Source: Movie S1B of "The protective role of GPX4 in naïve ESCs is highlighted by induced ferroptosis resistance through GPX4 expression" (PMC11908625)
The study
The authors compare mouse embryonic stem cells (ESCs) in two pluripotent states, naïve and primed, and ask how each depends on the antioxidant β-mercaptoethanol (bME) in the culture medium.

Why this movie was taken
It is one of a set of four conditions, naïve and primed ESCs each with and without bME. This one shows J1 cells, a naïve mouse ESC line, in medium lacking bME. The standard naïve culture is on gelatin in serum medium with LIF, a MEK1 inhibitor, a GSK3β inhibitor and 0.1 mM bME. Single panel, transmitted-light live imaging (JuLI Stage), with no fluorescent marker. The printed clock starts at 0 h and gives a total of 72 h; the last usable frame reads 41 h. The interval between images is not stated. Scale bar 180 µm.

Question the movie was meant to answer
How do naïve ESCs look and behave over time in medium without bME?

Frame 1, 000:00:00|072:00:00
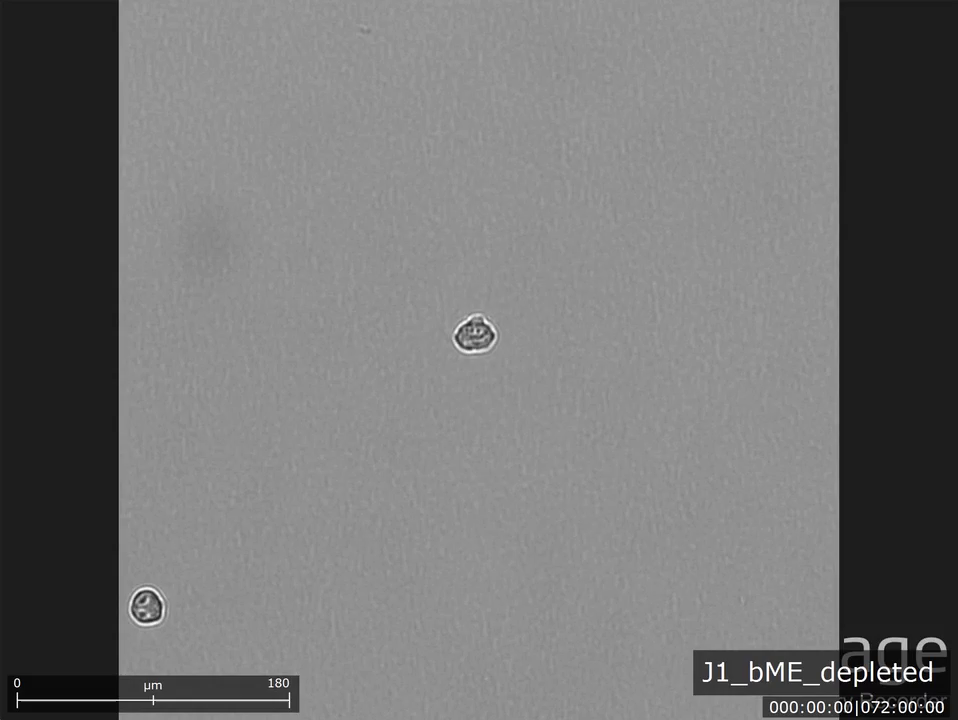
Naïve mouse ESCs self-renew as compact, domed colonies: LIF signals through STAT3, and MEK and GSK3β inhibition block differentiation cues and stabilise β-catenin, while E-cadherin holds daughter cells together after each division. In general, bME helps cultured cells by reducing cystine in the medium to forms that they import easily, which supplies cysteine for glutathione, the main thiol buffer against peroxides. Without it, cells must rely on cystine uptake through xCT, on making cysteine from methionine, and on their own NADPH-driven reduction. The experiment asks whether naïve cells can live and multiply on those resources; redox state itself is not reported here, since transmitted light shows only shape, refractility and number.

At time zero the culture is very sparse, with just two isolated, rounded bodies on bare gelatin. Both have sharp, refractile edges and textured interiors with no spread lamella, as expected of ESCs recently seeded and weakly attached, though rounding alone cannot separate this from stress. At roughly 20–25 µm across they are large for single ESCs, and the more central one carries a small bulge, so it is probably a clump of a few cells or a blebbing cell. Such isolation leaves them little help from neighbours in conditioning the medium.

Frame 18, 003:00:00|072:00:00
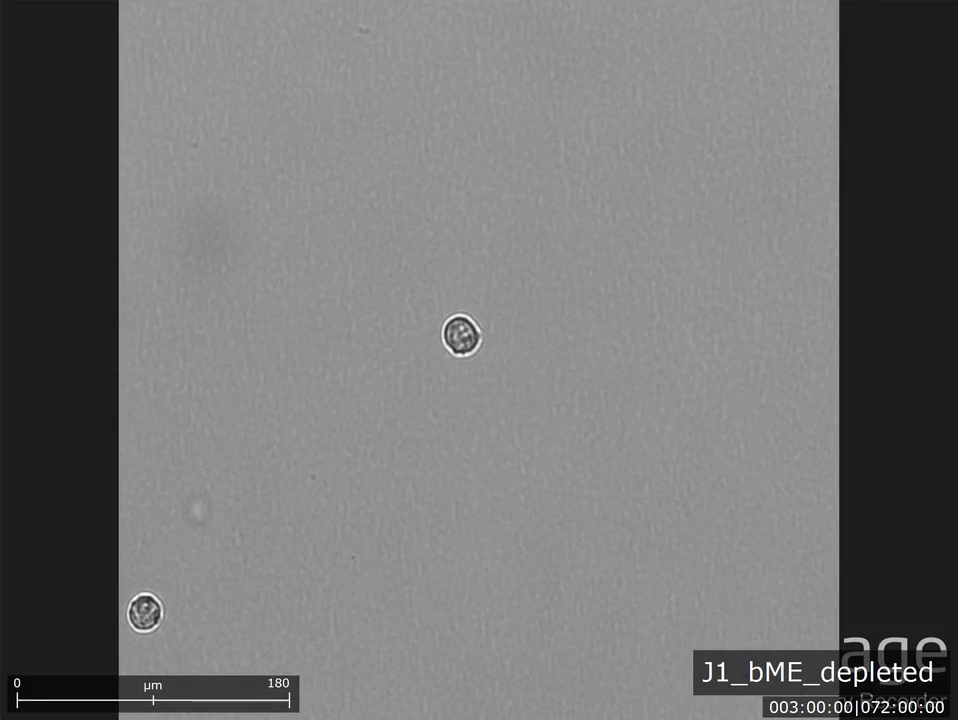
Both naïve cells remain rounded and weakly attached after 3 h, but the more central one is still remodelling its surface. It withdraws its bulge within the first hour, becomes pear-shaped with a small point by 2 h, then returns to a near-smooth oval. Such reversible changes suggest an active actomyosin cortex: pressure pushes membrane out where the cortex is weak, and actin and myosin reassemble and pull it back. The bulge's disappearance without any division or separation makes a bleb or short protrusion on a single cell more likely than the clump I suggested.

That cell also shifts about 10 µm and its neighbour only a few, with no spread lamella, so slow crawling and passive rolling are both possible. Their internal textures keep changing, perhaps through rotation or organelle movement. Neither cell divides or breaks up. Existing glutathione may be buffering early bME loss, but 3 h is too short to judge either survival or growth.

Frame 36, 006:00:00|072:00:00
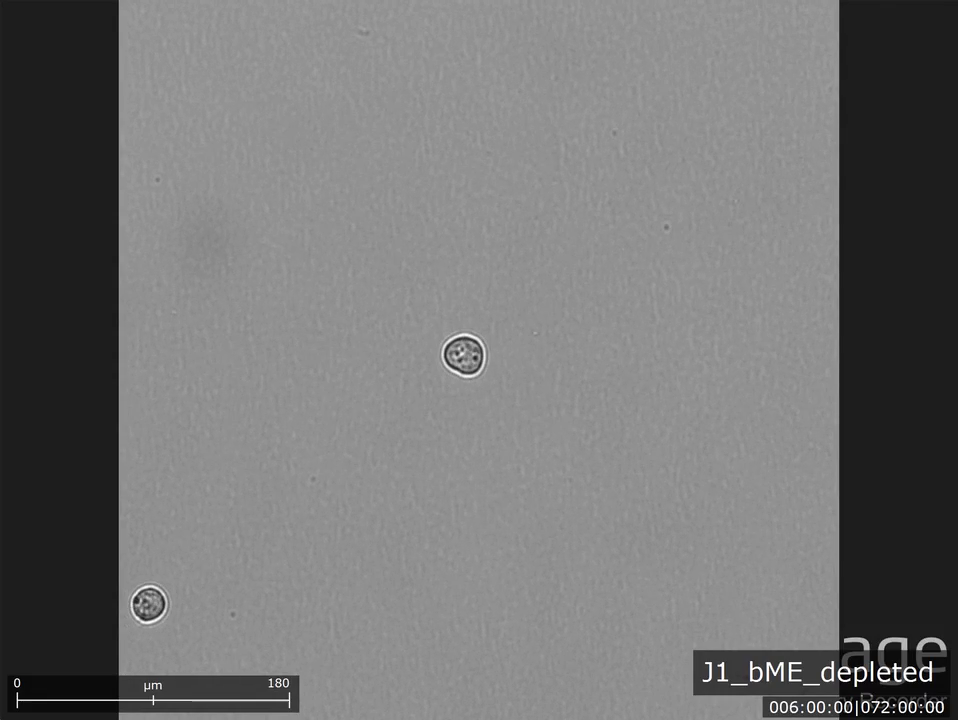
The more central naïve cell briefly gains traction on the gelatin and then lets go. By 4 h it has stretched into an angular shape with one tapered end, and its body has moved about 10 µm in that direction. By 5 h it is round again, and it barely travels further. A corner drawn out to a point suggests an actin-driven protrusion with an adhesion pulling on it, probably through integrins, more than the pressure-driven bleb I proposed. Losing that hold lets cortical tension round the cell up. Frames an hour apart cannot show whether attachment failed or was released.

Its outline is modestly larger at 6 h than at 3 h, which could mean growth, swelling or slight flattening. Its neighbour stays round, shifting only about 6 µm. Both now contain dark inclusions, perhaps vacuoles or lipid droplets, which do not establish oxidative damage. Neither cell has divided or lysed. Since mouse ESC cycles commonly last about 12 h or more, this does not yet indicate arrest.

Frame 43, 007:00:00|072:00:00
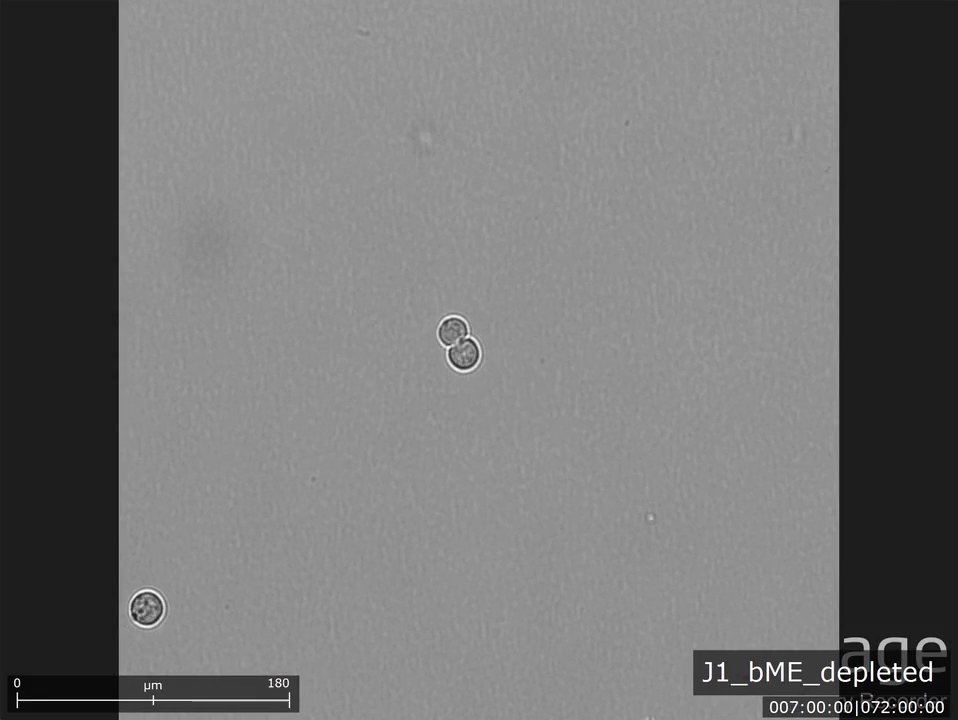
The more central naïve cell divides between 6 and 7 h, so at least one cell can complete mitosis without bME. It is replaced by two smooth, round cells pressed together, about 18 and 21 µm across. If treated as spheres, their combined volume roughly matches that of the roughly 25 µm parent, which favours cleavage over a second cell drifting in. Spindle alignment and actomyosin furrowing fall within the unrecorded hour, so the frames do not show whether the final bridge has been cut. The daughters probably stay together through that bridge, E-cadherin, or both, giving the first step of a colony.

The rounding I attributed to lost adhesion may partly have been preparation for mitosis, and the enlargement is compatible with pre-division growth. This cell could have been seeded late in its cycle with thiol reserves, so one division does not show sustained proliferation. Its neighbour remains round, intact and undivided.

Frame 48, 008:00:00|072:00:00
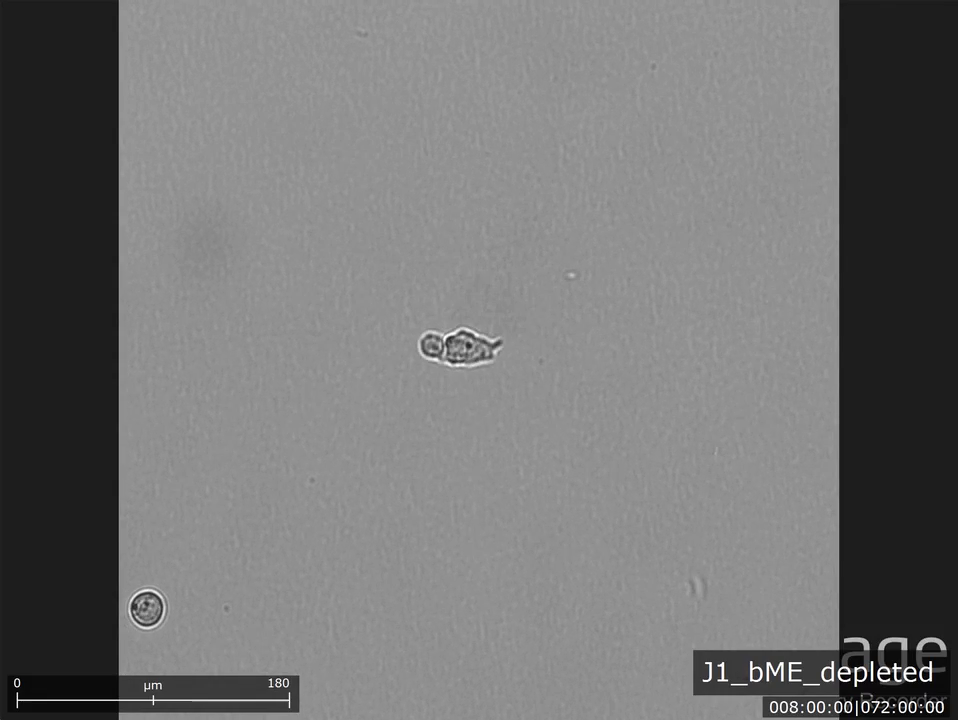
The newly divided pair is leaving its mitotic rounding, and one daughter now grips the gelatin while the other stays round. The larger cell has stretched to roughly 40 µm long, with an uneven margin, a weaker refractile edge that suggests flattening, and a thin process pointing away from its sister. As CDK1 activity falls after mitosis, cells generally relax their stiff cortex and rebuild integrin adhesions, so Rac- and Arp2/3-driven actin protrusion probably produces this shape. Early apoptotic blebbing could also roughen the outline, but the drawn-out process and lack of fragments favour spreading.

The sister is a smooth sphere about 16 µm across, still touching the spread cell, so a bridge or E-cadherin contact probably persists. The pair's axis has swung by roughly 60°, perhaps pulled round by the spreading cell, though a one-hour gap prevents tracking which daughter is which. The distant undivided neighbour stays round, so weak attachment is not shared equally by all cells here.

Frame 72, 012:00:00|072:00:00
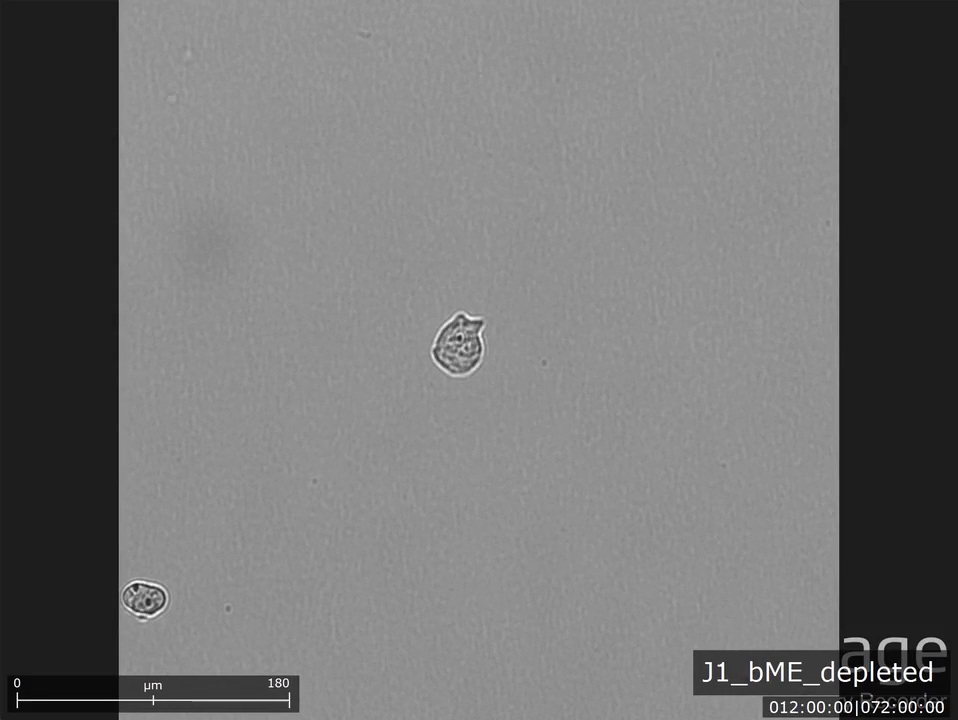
The two daughters appear to compact into a single small colony, the arrangement naïve ESCs favour. By 9 h the round sister no longer stands apart, and a smooth oval about 39 by 28 µm replaces the pair. In ESCs, E-cadherin and cortical actomyosin enlarge cell contacts and hide borders in this way. The oval's area is close to that of the two cells combined, so both are probably still there, though no internal boundary is resolved; refusion after failed cytokinesis or loss of the small sister remains possible.

From 10 to 12 h the cluster reaches about 34 by 43 µm, probably by spreading, growth or both. Its pointed corners form and withdraw on different sides while its centre barely moves, suggesting competing protrusions and short-lived adhesions.

The distant cell stays nearly round until 11 h, then becomes an irregular oval about 30 by 25 µm with a small protrusion. It may be starting to attach, or blebbing. Nothing lyses or divides, so early survival continues without bME.

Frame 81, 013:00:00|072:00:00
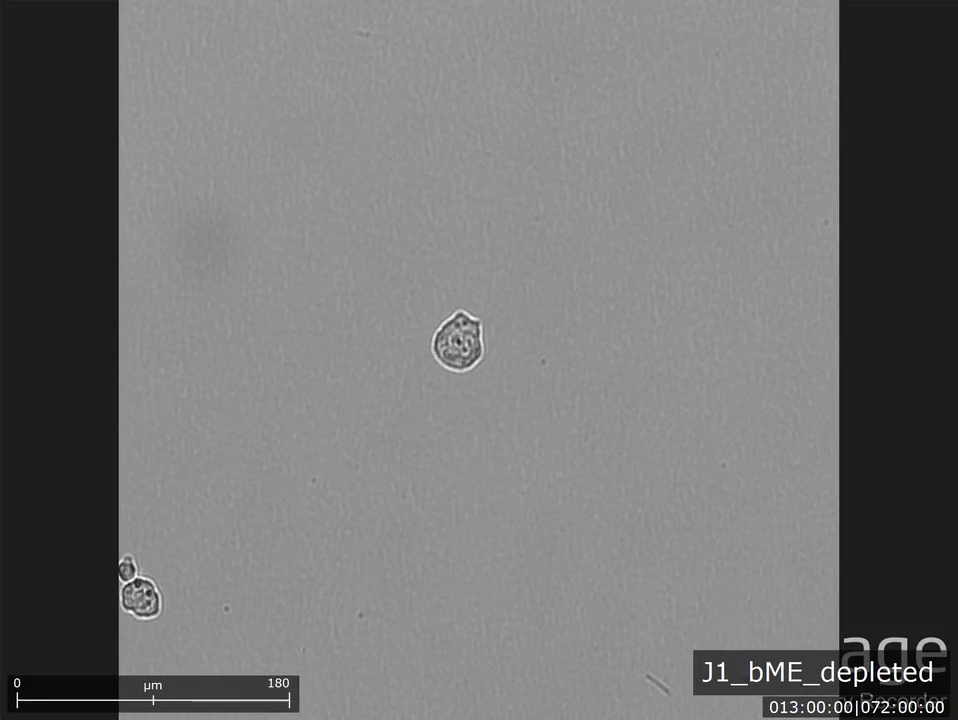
The distant cell gains a small companion between 12 and 13 h, but this does not look like the even division seen in the more central cell. The new body is only about 10 by 17 µm in view and is partly cut off by the field edge. The main cell remains about 25 by 27 µm, so it has not halved. It also showed no mitotic rounding at 12 h, although that phase could fall between hourly images. A small cell or fragment may have drifted or crawled in and stuck, perhaps through E-cadherin. Alternatively, the main cell may have pushed out a large bleb or divided unequally. Its lumpier margin and persistent dark inclusions keep stress possible, but do not show apoptosis.

The central cluster smooths its margin, drawing in the notched corner and keeping one blunt point. Its size is nearly unchanged, about 33 by 41 µm, so its cortex is probably reshaping protrusions without measurable growth. No boundary between daughters is resolved, and neither group has clearly lysed.

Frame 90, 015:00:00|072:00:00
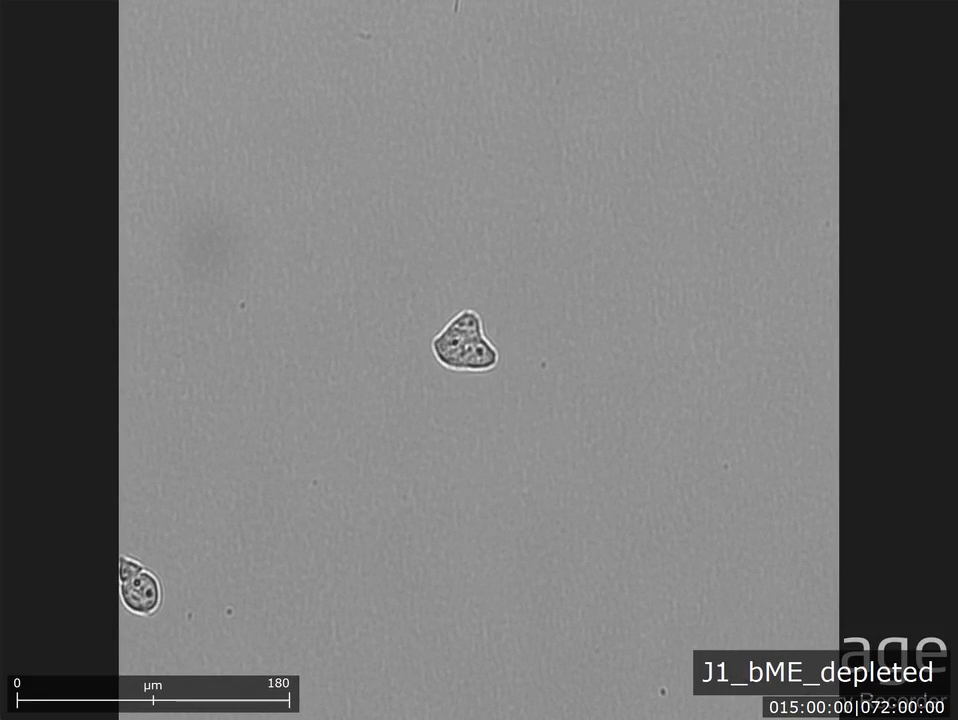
The central colony is gripping the gelatin more firmly and spreading along two fronts. At 14 h it pulls into a sharp peak with a small bump at the opposite corner. By 15 h the peak has blunted while the bump has grown into a broad lobe, widening the colony from about 34 to 44 µm. The inward-curving edge between the lobes suggests adhesions at the corners, with contractile actomyosin pulling the unattached margin inward. Discrete dark spots now stand out in both lobes. Some may be nucleoli made visible by flattening, as well as the vacuoles or droplets I proposed, but they do not count the cells.

The distant cell's companion rounds up at 14 h, then lies flat along it by 15 h, broadening their contact while a border remains. This favours a live cell adhering, probably through E-cadherin, over a fragment or bleb, though its origin stays unresolved. Neither group clearly divides or lyses, so cells without bME are still attaching and remodelling.

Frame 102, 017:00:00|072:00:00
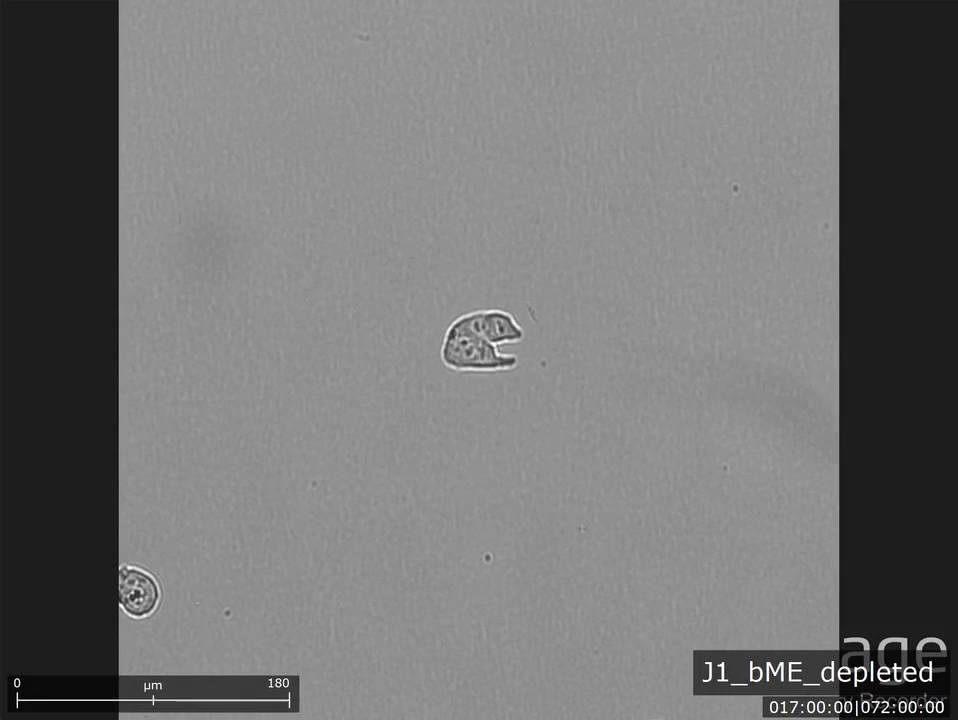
Both daughters in the central colony are probably polarising the same way, so the pair is starting to crawl as well as spread. By 16 h the lower lobe is drawn into a thin spike and the upper one hooks forward. By 17 h both point the same way as parallel arms, with a deep cleft between them. The leading tips advance about 17 µm while the rear follows only about 6 µm, lengthening the colony to roughly 54 µm. Actin protrusion and new integrin adhesions probably extend the arms, and adhesion at the rear holds the body back.

A faint line runs inward from the cleft and dark spots lie on both sides of it. This suggests a cell–cell border and makes refusion or loss of the small sister less likely.

The distant cell becomes rounder and its inclusions gather centrally, while its companion is now barely in view, perhaps having slid outside the field. The rounding could precede mitosis or reflect weaker attachment; neither group has divided or lysed.

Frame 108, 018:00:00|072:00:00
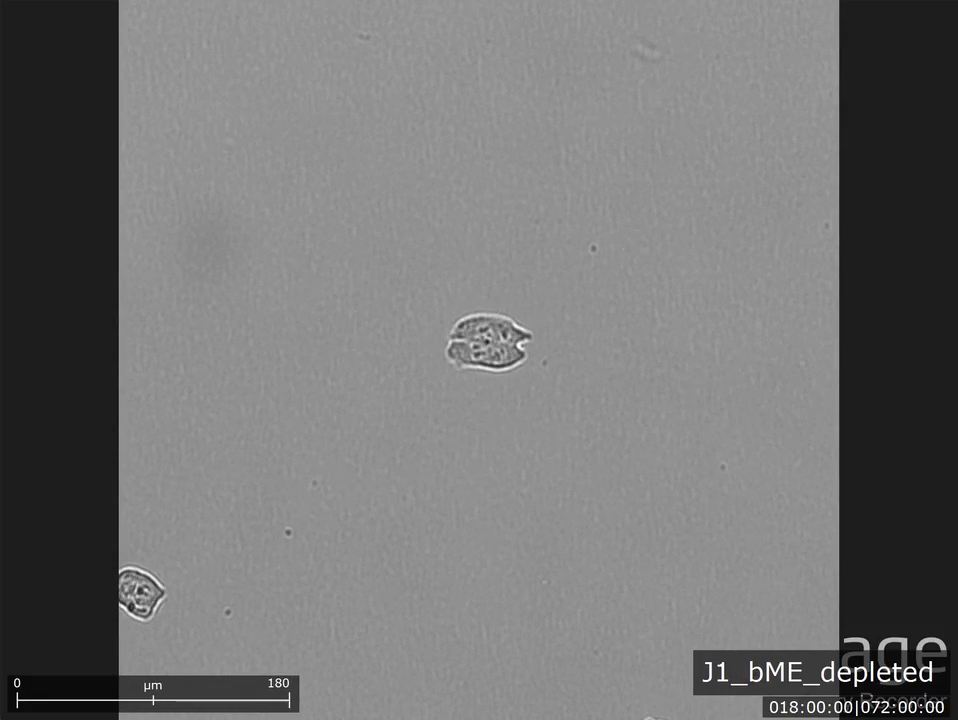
The two daughters in the central colony are probably zipping together side by side while still inching forward. The leading cleft fills from about 19 µm deep to 8 µm, mainly because its base advances roughly 16 µm while the tips gain only about 7 µm. E-cadherin contacts extending between the arms, with actin pushing the membranes together, would close it this way; lamella spreading into the gap could do the same.

A new notch opens at the rear, almost opposite the remaining cleft, with a short line running inward. Paired notches strengthen the case for two cells meeting along the colony's long axis, although no continuous border is resolved between them. The rear advances only about 3 µm, so adhesion there probably still resists movement.

The distant cell draws out a blunt point toward open gelatin. This argues against the mitotic rounding I considered and suggests renewed attachment. Neither group divides or lyses, so motility and contact remodelling persist at 18 h without bME.

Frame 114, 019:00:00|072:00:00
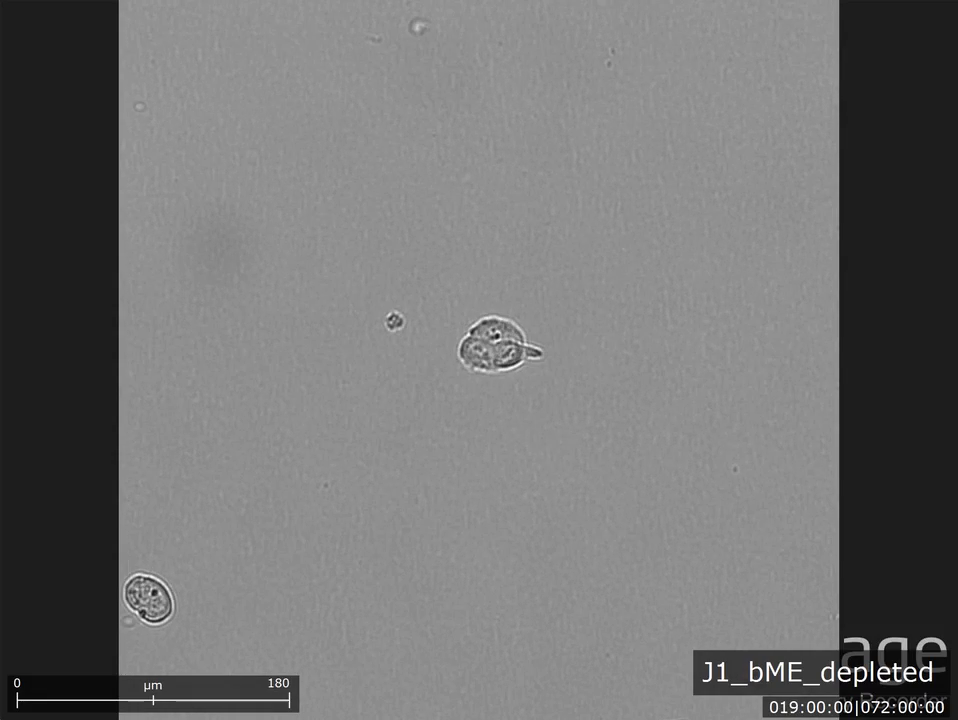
The central colony pulls in its broad front and compacts, probably as contractile actomyosin retracts the two arms once their adhesions give way. The whole field of view jumps about 8 µm between these two images; allowing for that, the rear stays within about 1 µm of its place while the front of the main body draws back roughly 12 µm. The body is now about 44 µm long, and the arms give way to one finger-like process about 11 µm long whose tip lies almost where the leading tip was at 18 h. This favours a retraction remnant still anchored at its tip, though actin could also be holding it out. The crawl has therefore stopped.

Curved internal lines now outline an upper compartment and two lower ones, so my simple side-by-side pair looks incomplete. A daughter may have divided, as is plausible about 12 h after the first division, but no rounded mitotic cell was caught; overlap or folding of two cells remains possible.

A granular, lobed body about 12 µm wide appears some 36 µm behind the colony. It resembles an apoptotic fragment, but may have drifted in, so it is not proof of death here.

The distant cell withdraws its point and, now wholly in view, is a single smooth oval with no companion beside it. At about 29 µm across against 22 µm at 10 h, it has roughly twice its earlier volume if treated as a sphere, so it may have grown, or the companion may have compacted into it.

